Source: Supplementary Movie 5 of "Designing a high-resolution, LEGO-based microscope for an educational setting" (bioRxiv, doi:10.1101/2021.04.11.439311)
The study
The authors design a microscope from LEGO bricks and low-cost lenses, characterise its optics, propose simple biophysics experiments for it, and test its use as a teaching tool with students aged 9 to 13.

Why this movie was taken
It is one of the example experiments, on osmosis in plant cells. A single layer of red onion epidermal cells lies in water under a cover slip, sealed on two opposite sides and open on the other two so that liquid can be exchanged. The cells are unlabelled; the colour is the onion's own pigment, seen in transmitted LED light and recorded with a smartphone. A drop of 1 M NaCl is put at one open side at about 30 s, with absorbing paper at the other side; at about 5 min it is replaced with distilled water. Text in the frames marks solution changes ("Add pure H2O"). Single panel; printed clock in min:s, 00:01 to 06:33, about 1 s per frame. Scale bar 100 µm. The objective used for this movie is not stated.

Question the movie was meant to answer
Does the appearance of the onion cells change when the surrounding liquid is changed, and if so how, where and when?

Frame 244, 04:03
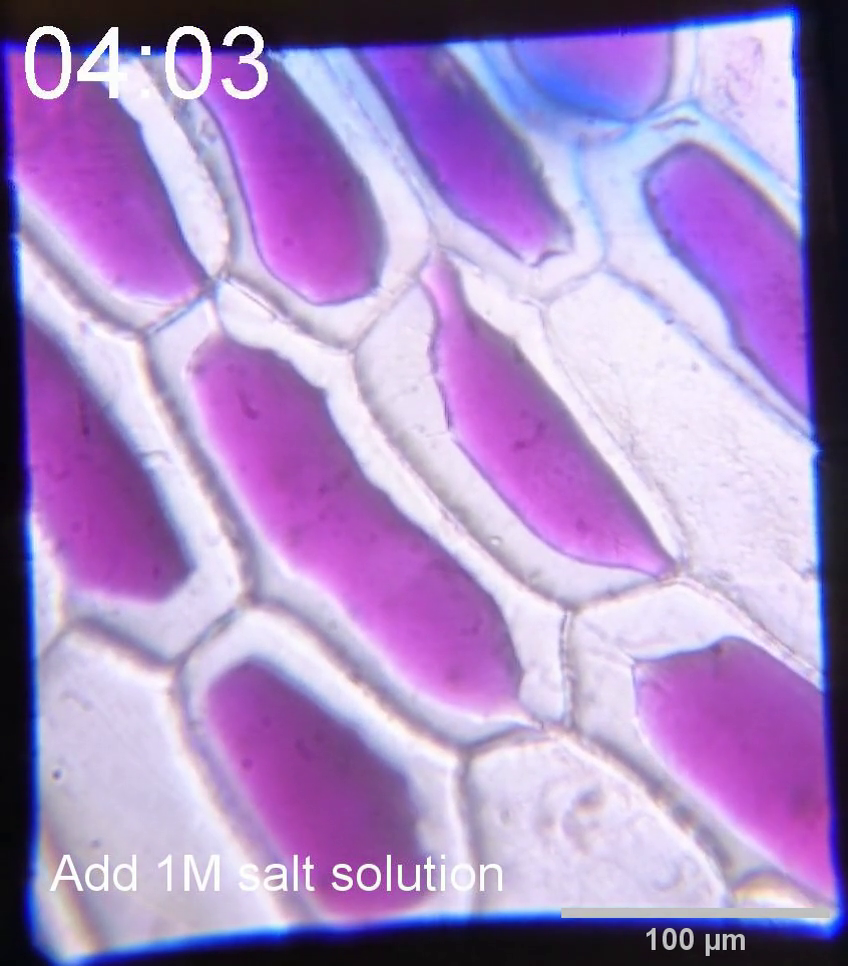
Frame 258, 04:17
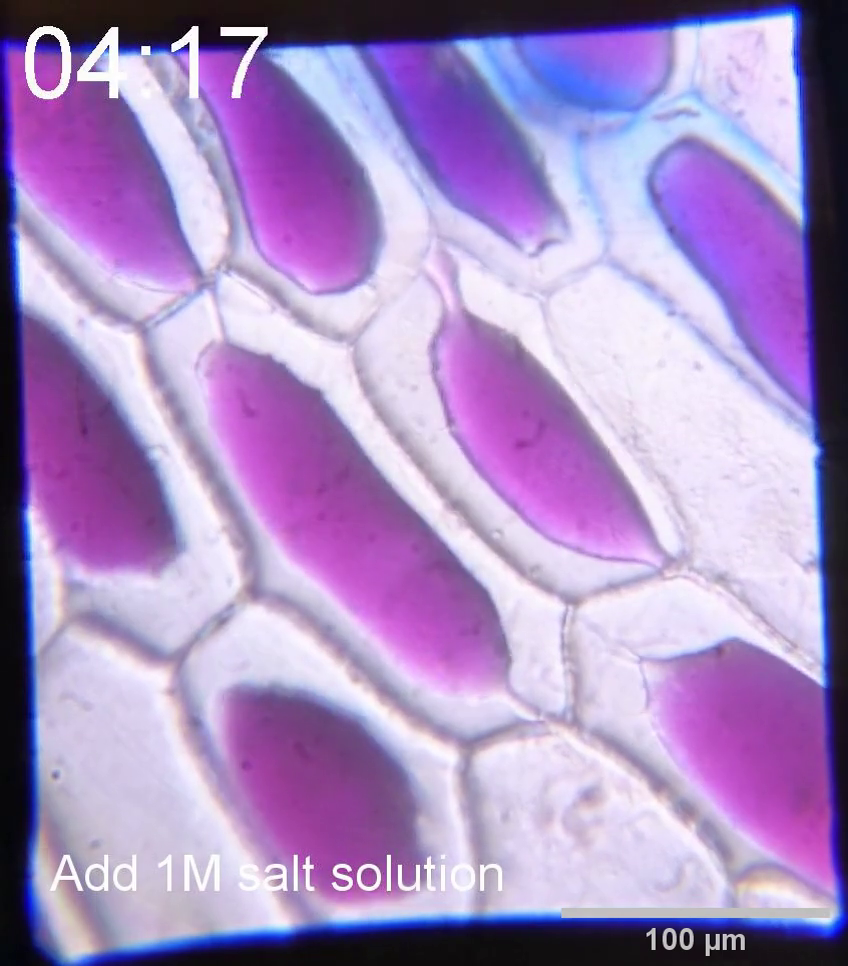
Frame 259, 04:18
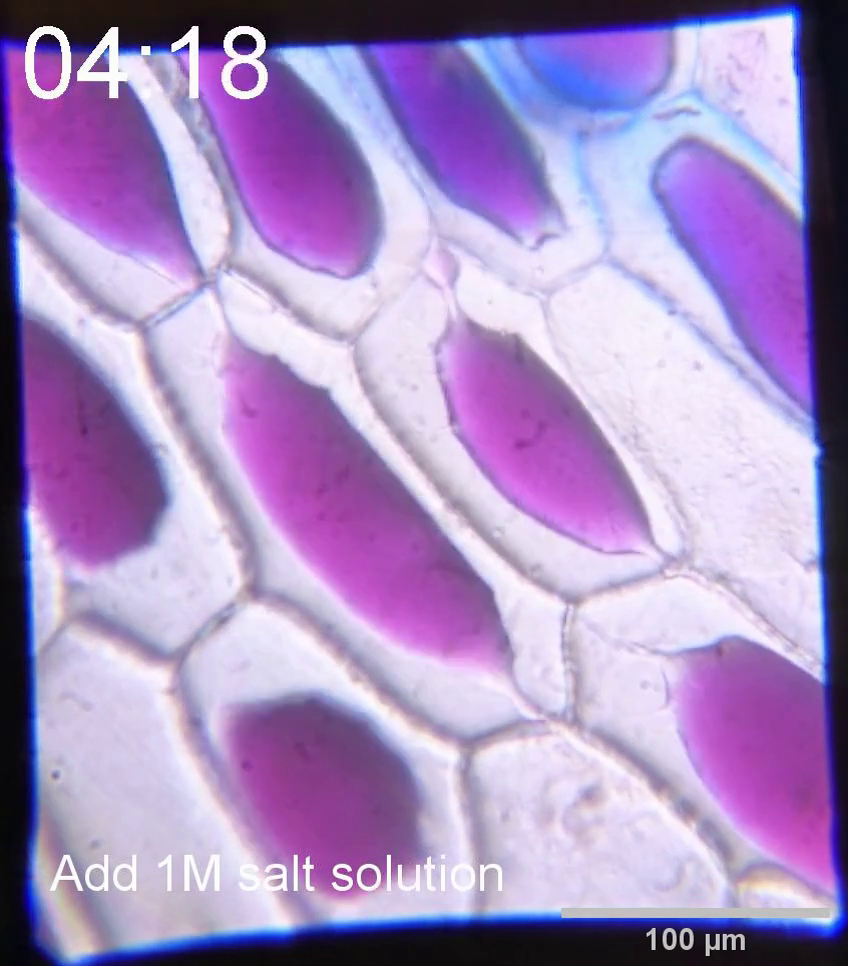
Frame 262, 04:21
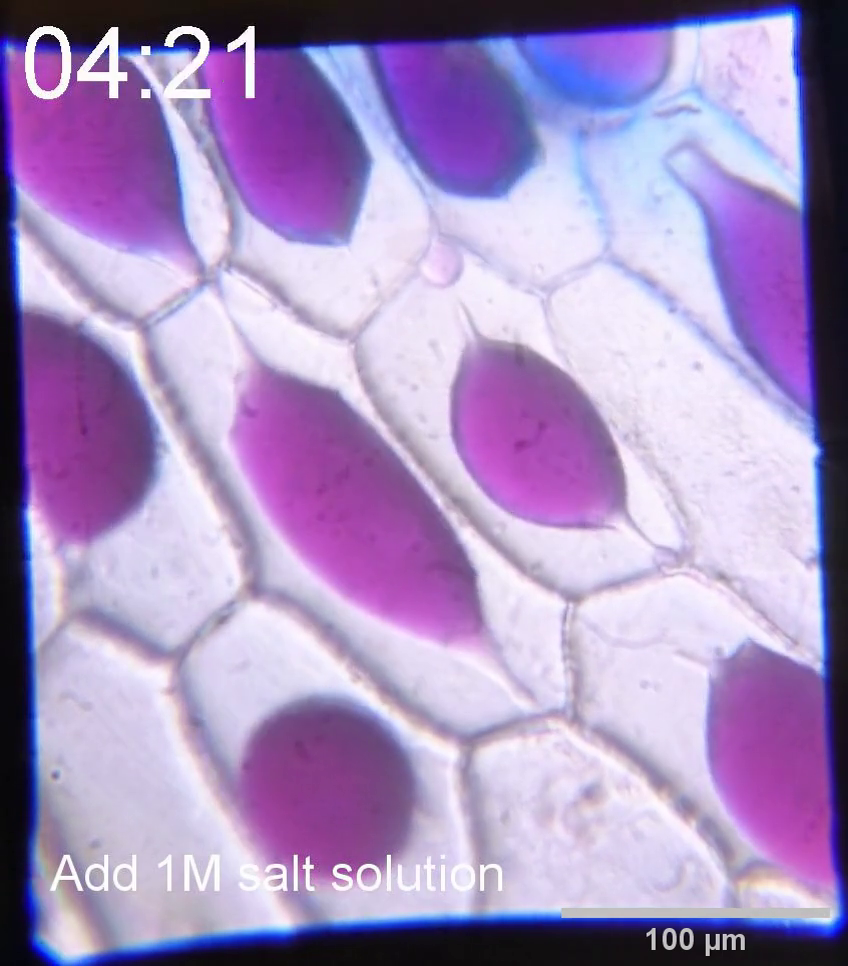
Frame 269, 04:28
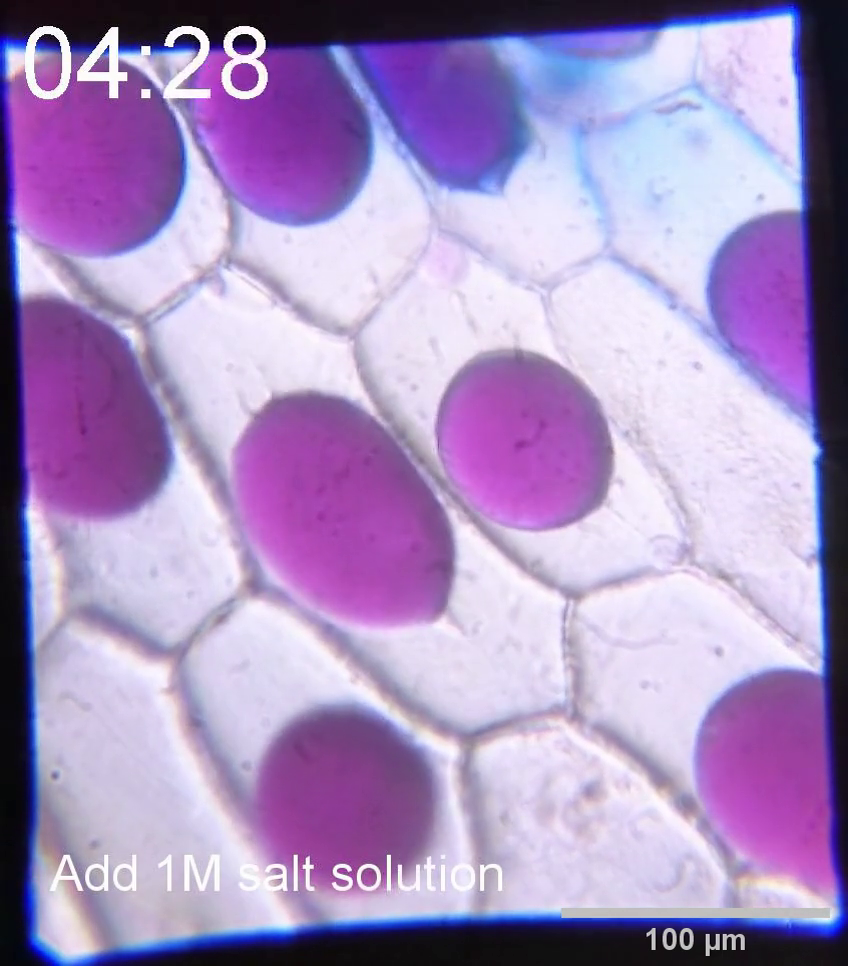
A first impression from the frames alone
Near-synchronous release of wall-anchored protoplasts, with rounding running directly into swelling before the water caption. Seen: after about a minute of slow retreat with adhesion-shaped outlines, nearly every protoplast drops its pointed ends and rounds within about 14 s. The two central outlines are already enlarging by 04:28, while the salt caption is still shown. Known: concave protoplasts of other plant cells usually become convex gradually. Inference: a common trigger is likely. Arriving water or a fresh liquid front could weaken ionic or mechanical wall-membrane attachment, so the removal of salt rather than further shrinkage may release the protoplasts. Faster playback or an edited time base is a serious alternative.

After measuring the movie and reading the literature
Onion protoplasts let go together, probably as water arrives
Nine of ten pigmented onion protoplasts, shrunken in salt and still pinned to their walls, began to break loose within three seconds of one another and rounded up, and the two cells fully in view were already enlarging before the 'Add pure H2O' label appeared, so water had probably arrived earlier than labelled.

No control with constant salt and no flow tracer exist, so the cause of this event can only be inferred.

The event itself is clear. Red onion protoplasts had been shrinking in salt since frames 141-164, keeping lobed outlines because parts stayed stuck to the wall. By frames 250-254 shrinkage had almost stopped. Then 9 of 10 pigmented objects began to let go at frames 257-259, with the fastest movement at 259-261; the tenth, at the corner, followed several seconds later. The two cells wholly in view lost their elongated form with time constants of about 2.4 and 3.5 s. In one, the pointed ends drew into threads and the upper one broke, leaving a pale pink droplet in the corner. Continuous kymographs and a clock that advances at every frame argue against a splice.

Both whole cells reached their smallest area at frames 262-265, whatever the threshold, and then grew. The caption switches to water only at frame 271. Enlargement therefore starts before the label. Among eight segmented cells six show this; one is nearly flat and one keeps shrinking until 277, and most of these are cut by the field edge.

The simplest account is that water or diluted salt reached the field some time in frames 246-257. Tissue motion restarted at 255, but a similar movement occurred at 246-250, when one cell may already have begun to change. Five earlier motion episodes, with cells already anchored and detached, did not round the two cells measured, so a jolt alone is unlikely. I put the liquid exchange at about 75%.

How the anchors failed is unknown. I first thought the recoil happened at unchanged volume and that swelling extrapolated back to the release; neither survived checking. The volume proxy falls 15-19% in one cell and the extrapolation spans frames 248-266. Loss of ionic adhesion, shear, early swelling and membrane damage all remain possible; two cells later lost their sharp pigment edge.

The source paper prints the states before and after, at 4:00 and 5:00 in Fig. 6b, but not the release. The nearest opened paper already says that Arabidopsis protoplasts 'rounded up at the onset of deplasmolysis' (PMC4844282), and moss loses wall connections and becomes convex over minutes without liquid change (PMC7238208). What is left as new is the few-second timing across this one field and one torn tether. The practical lesson is that the water caption should not be used to time re-swelling.

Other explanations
1) Mechanical jolt or flow shear alone: about 10%. Against: in 5 of 5 motion episodes over 0.9 px between frames 184 and 253 (peaks 1.2-2.2 px), with cells already detached and anchored, the sampled outlines of C and R stayed elongated (C aspect ratio rose 3.60 to 4.04). For: motion does restart at 255, and shear may assist dilution.
2) Gradual concave-to-convex change in constant salt: about 7%. Documented over minutes in moss (PMC7238208). Against: the synchrony and the following enlargement.
3) A second, stronger salt dose: about 5%. For: C's volume proxy drops 15-19% at 260 before rising, and T3 keeps shrinking to 277. Against: R does not show that drop, and both C and R then grow.
4) Edited or accelerated playback: about 3% within the window; clock and kymograph are continuous, but a printed clock cannot prove raw timing. 
5) Compatible with any trigger: plasma-membrane rupture, leaving the vacuole to round up, about 10%. For: W and R lose their sharp pigment edge at about 298-308. Against: most others re-expand with sharp edges. Not resolvable without a membrane stain.

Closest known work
Nearest: PMC4844282 (opened), Arabidopsis hypocotyl, 0.8 M mannitol then 0.4 M mannitol then water, liquid drawn under a coverslip with filter paper; legend: 'The protoplast rounded up at the onset of deplasmolysis, incorporating Hechtian strands'. Same: rounding when hypertonic liquid is replaced. Differs: mannitol, stepped dilution, strands incorporated and not seen to snap, no seconds-scale field-wide timing in the passages read.
PMC7238208 (opened), moss in constant 0.8 M mannitol: loss of large membrane-wall connections and convex shape between 6 and 12 min. Same: anchor loss gives rounding. Differs: slow, no liquid change.
PMC5853952 (opened in passages): concave and convex forms in adjacent cells; strands, subprotoplasts.
PMC7284614 (not opened; abstract only): laser disruption of Hechtian strands in BY-2 gave no visible morphology change.
Left as new: only the near-synchronous, few-second timing in 9 of 10 objects in NaCl-treated onion, and one visibly torn tether. Oparka 1994 and Stadelmann 1964 on onion are cited there but were not read and could contain it.

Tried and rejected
Back-extrapolating the volume proxy to the release time: looked like frame 254 in one setting but ranges from 248 to 266 with threshold and window; withdrawn. Recoil at unchanged volume: holds roughly in R, not in C; withdrawn as a general claim. Summed absorbance as pigment conservation: falls about 20% during rounding then recovers, so non-linear. Absorbance across frame 185 steps in all cells, probably auto-exposure. Travelling front: plane fit R² 0.006 (onset), 0.54 (half-time); no front claimed, and the reader's cell order is not resolved beyond E and the blue object being later. Phase correlation mislocked in some patches; template matching used. Automatic vesicle sizing was threshold-limited.

